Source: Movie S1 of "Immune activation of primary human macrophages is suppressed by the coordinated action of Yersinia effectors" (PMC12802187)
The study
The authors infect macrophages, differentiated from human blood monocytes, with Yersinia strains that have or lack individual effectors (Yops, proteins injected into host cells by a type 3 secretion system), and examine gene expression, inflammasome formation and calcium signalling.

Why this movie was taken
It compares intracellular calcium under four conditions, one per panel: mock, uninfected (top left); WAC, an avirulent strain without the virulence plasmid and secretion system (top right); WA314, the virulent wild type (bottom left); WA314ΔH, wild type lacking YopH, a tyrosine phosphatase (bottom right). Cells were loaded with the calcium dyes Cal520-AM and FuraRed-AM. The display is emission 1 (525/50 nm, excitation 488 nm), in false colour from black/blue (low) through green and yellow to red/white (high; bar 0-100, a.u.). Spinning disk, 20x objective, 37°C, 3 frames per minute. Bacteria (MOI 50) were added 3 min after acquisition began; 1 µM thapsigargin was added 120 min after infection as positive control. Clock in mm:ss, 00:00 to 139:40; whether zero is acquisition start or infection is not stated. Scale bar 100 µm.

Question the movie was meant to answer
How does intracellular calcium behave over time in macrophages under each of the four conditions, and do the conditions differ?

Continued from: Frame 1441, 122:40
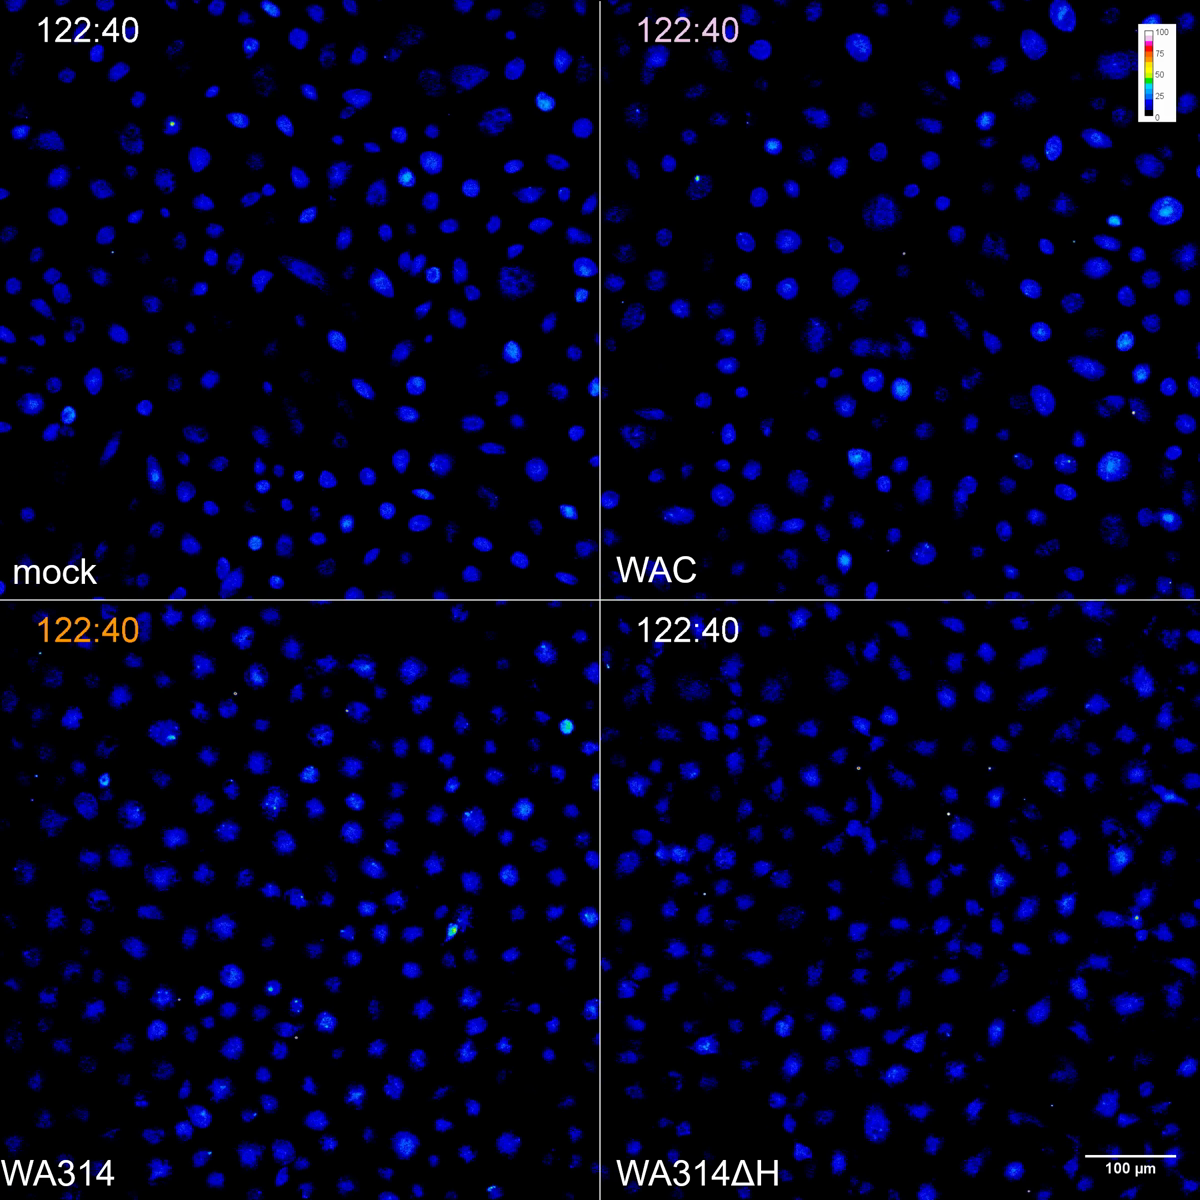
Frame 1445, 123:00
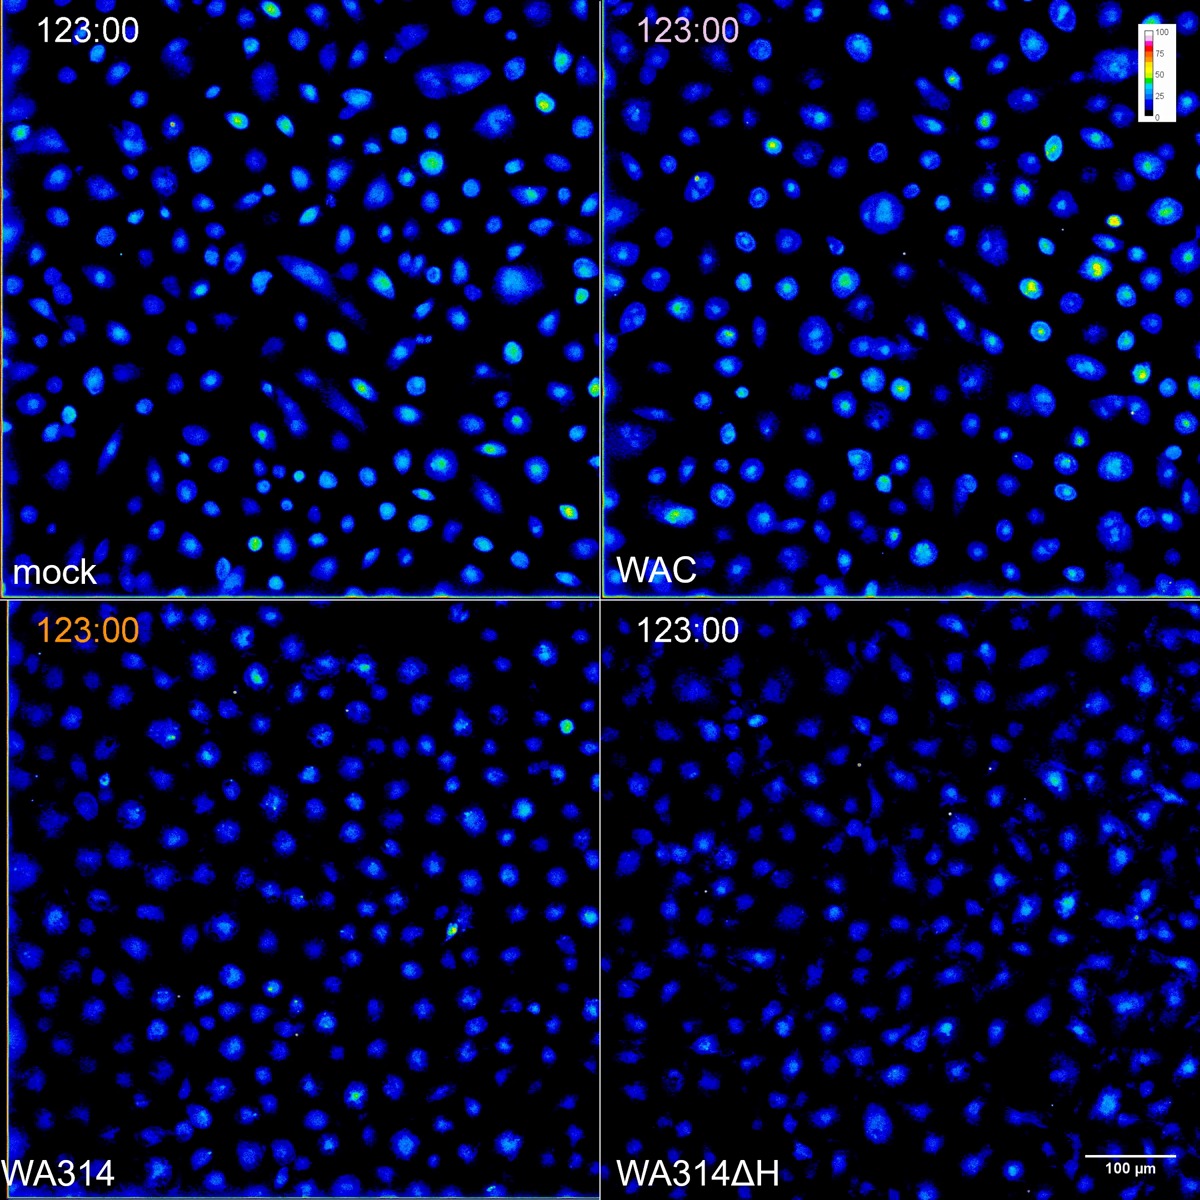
All four macrophage populations raise their signal within the same 20 s, for the first time as populations, and mock and WAC rise most. Individual mock and WAC cells brighten about 2.5 to 2.8-fold, many to a quarter or half of full scale and a few WAC cells beyond. WA314 and WA314ΔH cells brighten about 1.6-fold each, so both injected populations respond alike and less. Previously faint, mottled cells fill in smoothly.

All four fields also jump, which fits drug addition now and a clock started at acquisition. Handling at 03:00 brightened cells by only 15 to 30%, so a focus change poorly explains the larger step. Thapsigargin blocks SERCA and lets ER calcium leak out, but such a fast first step could also include release triggered by the addition itself, for example through ATP.

The smaller rise in Yop-injected macrophages could mean less releasable calcium, slower leak, staggered drug arrival or weaker dye signal. In WA314ΔH the rise is already stronger toward one side of the field, which favours staggered arrival there. One frame cannot yet show that stores are depleted or that YopH is responsible.

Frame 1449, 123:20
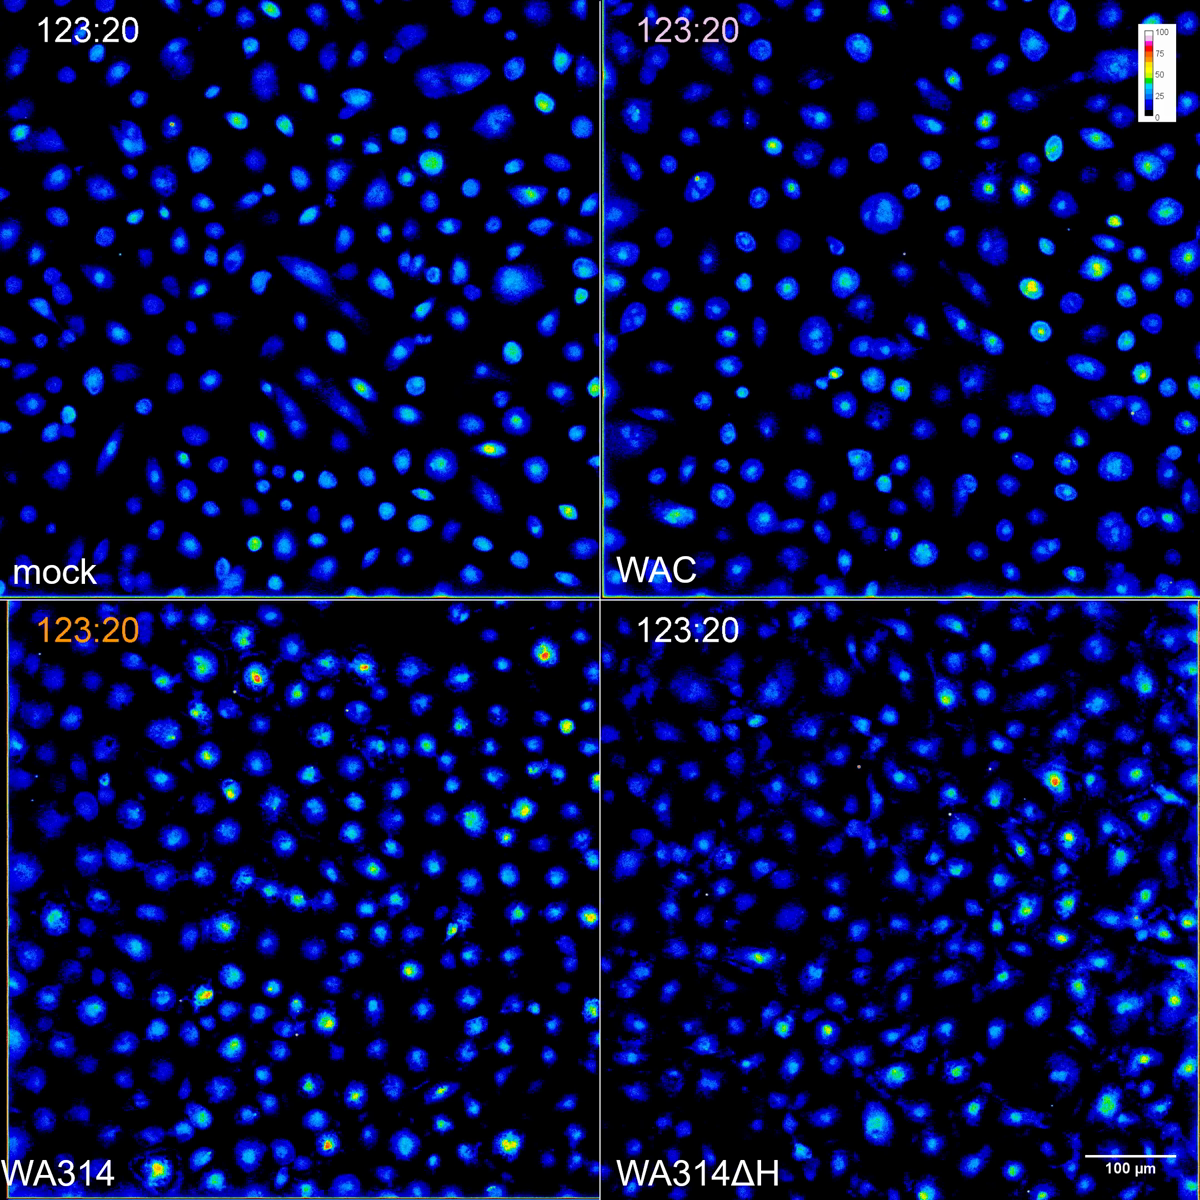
WA314 and WA314ΔH macrophages now climb beyond their small first step, while mock and WAC pause, so Yop-injected cells still hold releasable calcium. Most WA314 cells brighten, over 40% of them past a quarter of full scale and a few into the upper range, matching or exceeding the brightest mock and WAC cells. This answers the suggestion at 123:00 that their stores might be smaller. It also shows that the long quiet of WA314 was not due to empty stores or failed dye, which leaves a block upstream of ER release, such as YopH acting on tyrosine-kinase signalling, as the more likely explanation.

WA314ΔH cells rise unevenly, most strongly toward one side of the field, which fits the drug arriving from that side and could explain part of their lag. WA314 cells lag by about as much as a frame without any such gradient, so staggered arrival within the field does not explain theirs.

Mock and WAC cells hold near their new level, with only a few climbing further or easing back. The quick first step there has ended, and any slower thapsigargin leak has yet to show separately.

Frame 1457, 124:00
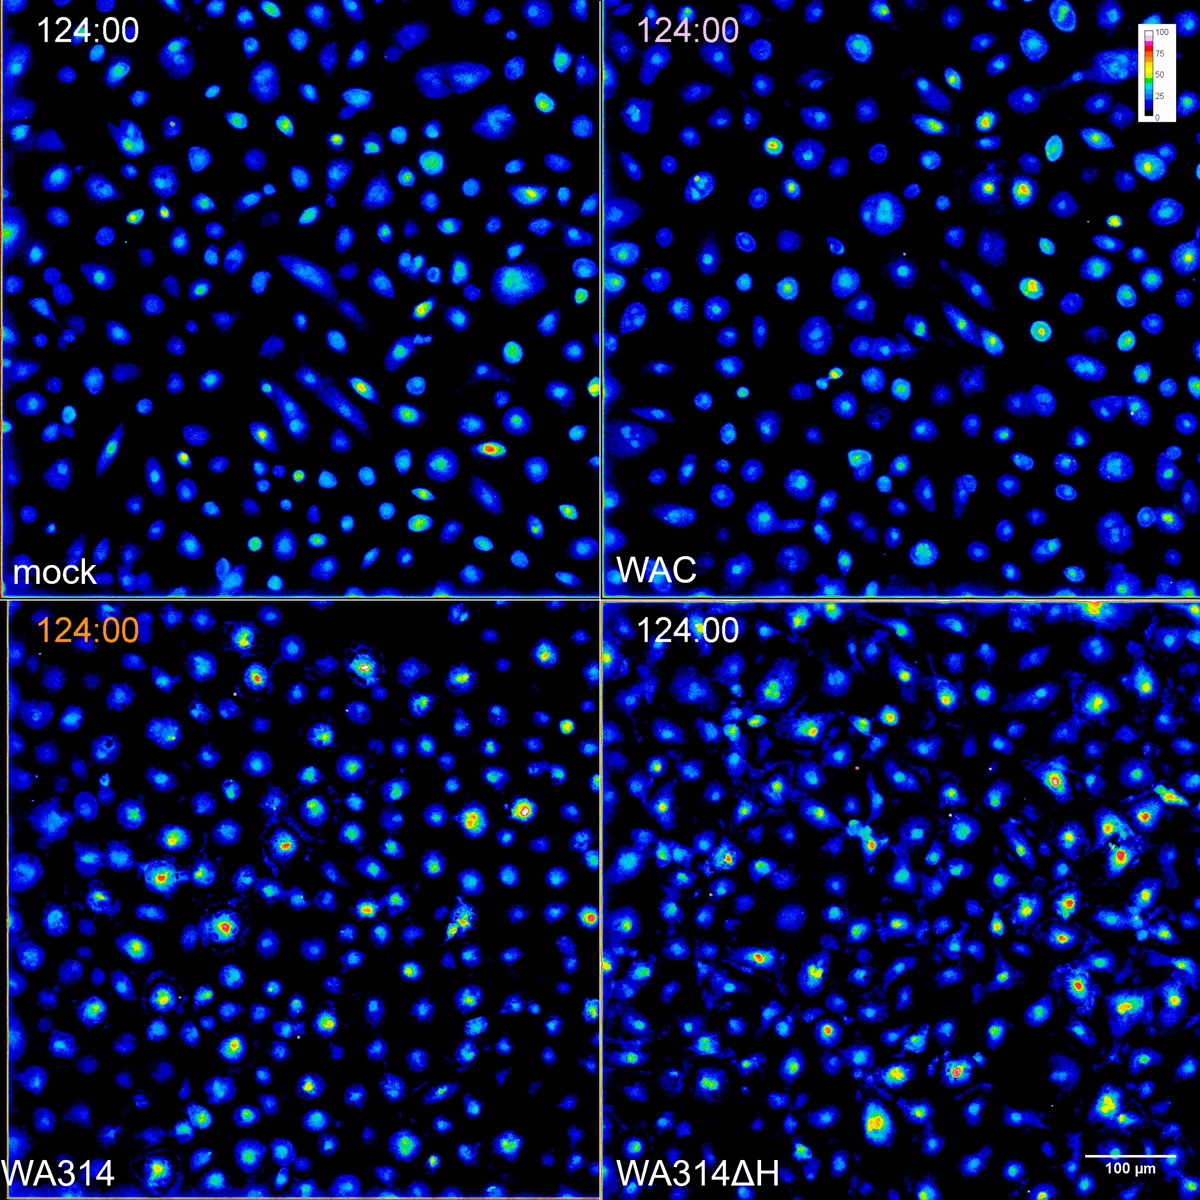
WA314ΔH macrophages now raise calcium across their whole field. The rise that began on one side crosses it by 123:40, and by 124:00 about 60% of cells are above a quarter of full scale and many peak in its upper half, well above anything they sustained during infection. Their modest, fading activity over the previous hour therefore probably reflected weak upstream signalling, not empty stores. This spread supports staggered arrival of the stimulus within that field. Whether this peak is SERCA block or a quicker release triggered by the addition is not yet clear.

In WA314, cells peak one after another: several of the brightest at 123:20 have fallen, while others now reach the top of the scale. With SERCA presumably blocked, plasma-membrane pumps, perhaps helped by mitochondria, must be clearing this calcium. Brief ATP-driven release could produce such fast peaks.

Mock and WAC begin a second climb: about one cell in six has risen clearly since 123:20, and almost none has fallen. Both Yop-injected populations now contain more very bright cells, but this need not mean larger stores, because rounded cells are thicker at their centres and Cal520 alone does not correct for that.

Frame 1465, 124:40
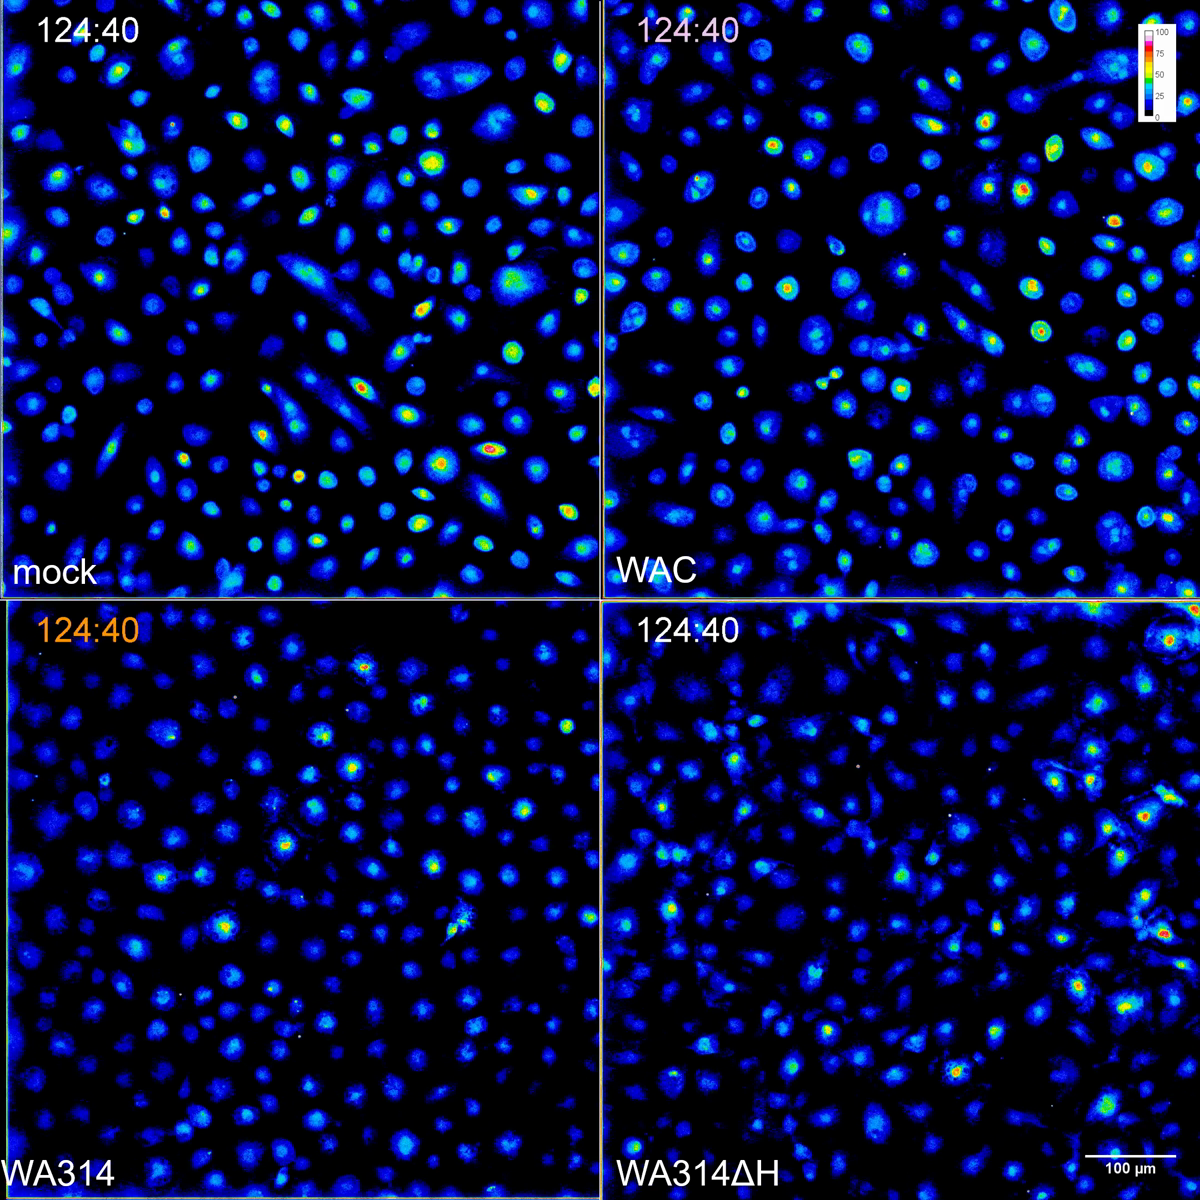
Yop-injected macrophages are clearing calcium quickly, while mock and WAC populations climb a second time. In WA314 nearly the whole population dims by 124:40, with only scattered cells at mid-scale or above. WA314ΔH cells also fall, though unevenly: many toward one side of the field stay raised, and a few there are still climbing. In mock and WAC the typical cell gains a further quarter since 124:00, several mock cells enter the upper half of the scale, and none falls clearly.

This slower second climb, about 80 s after the first step, fits progressive ER leak under SERCA block followed by store-operated entry better than the first step does. The rapid fall in injected cells shows that extrusion still works. A sustained rise under SERCA block usually needs store-operated entry, so entry may be weaker or later in injected cells, or extrusion faster. Because WA314ΔH also falls, YopH alone would not explain this.

Alternatively, the injected cells' early peak was partly ATP-driven release triggered by the addition, acting through G-protein-coupled receptors rather than tyrosine kinases. In neutrophils, YopH blocks integrin-driven but not G-protein-coupled-receptor calcium release (PMC7241846), so WA314 cells could respond this way despite their earlier silence.

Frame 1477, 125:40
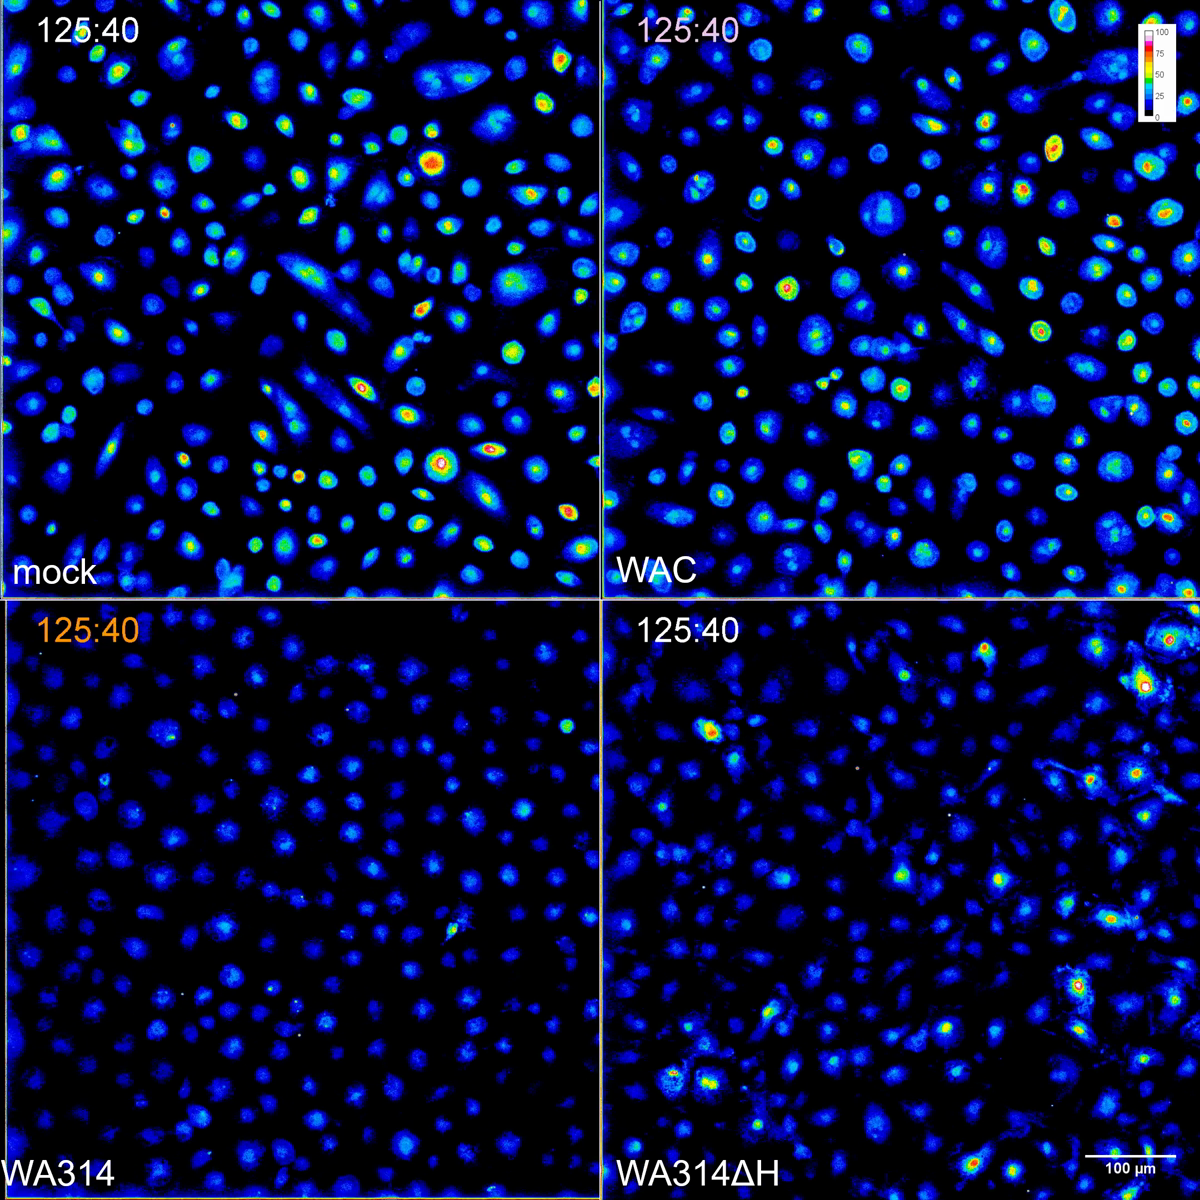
WA314ΔH macrophages now split: most clear their calcium, while individual cells fire strongly and out of step. The population falls until about 125:00, but one cell rises from then, two more are high by 125:20, one at the top of the scale, and several others join by 125:40. One cell falls after 124:40 and then rises again above its earlier level. These rises could come from ER calcium not yet leaked away or from bursts of calcium entry. If they are store release, the assumption that SERCA is already fully blocked in these wells looks doubtful.

WA314 cells are almost all low by 125:20, at about one and a half times their pre-drug signal, and do not refire. This clear contrast fits YopH suppressing renewed signalling or entry, though unequal drug delivery between wells could contribute.

Mock and WAC complete their second climb, the typical cell reaching about four times its pre-drug signal, and two mock cells are now near the top of the scale. Such sustained elevation fits store-operated entry balancing extrusion, which the WA314 cells do not show.

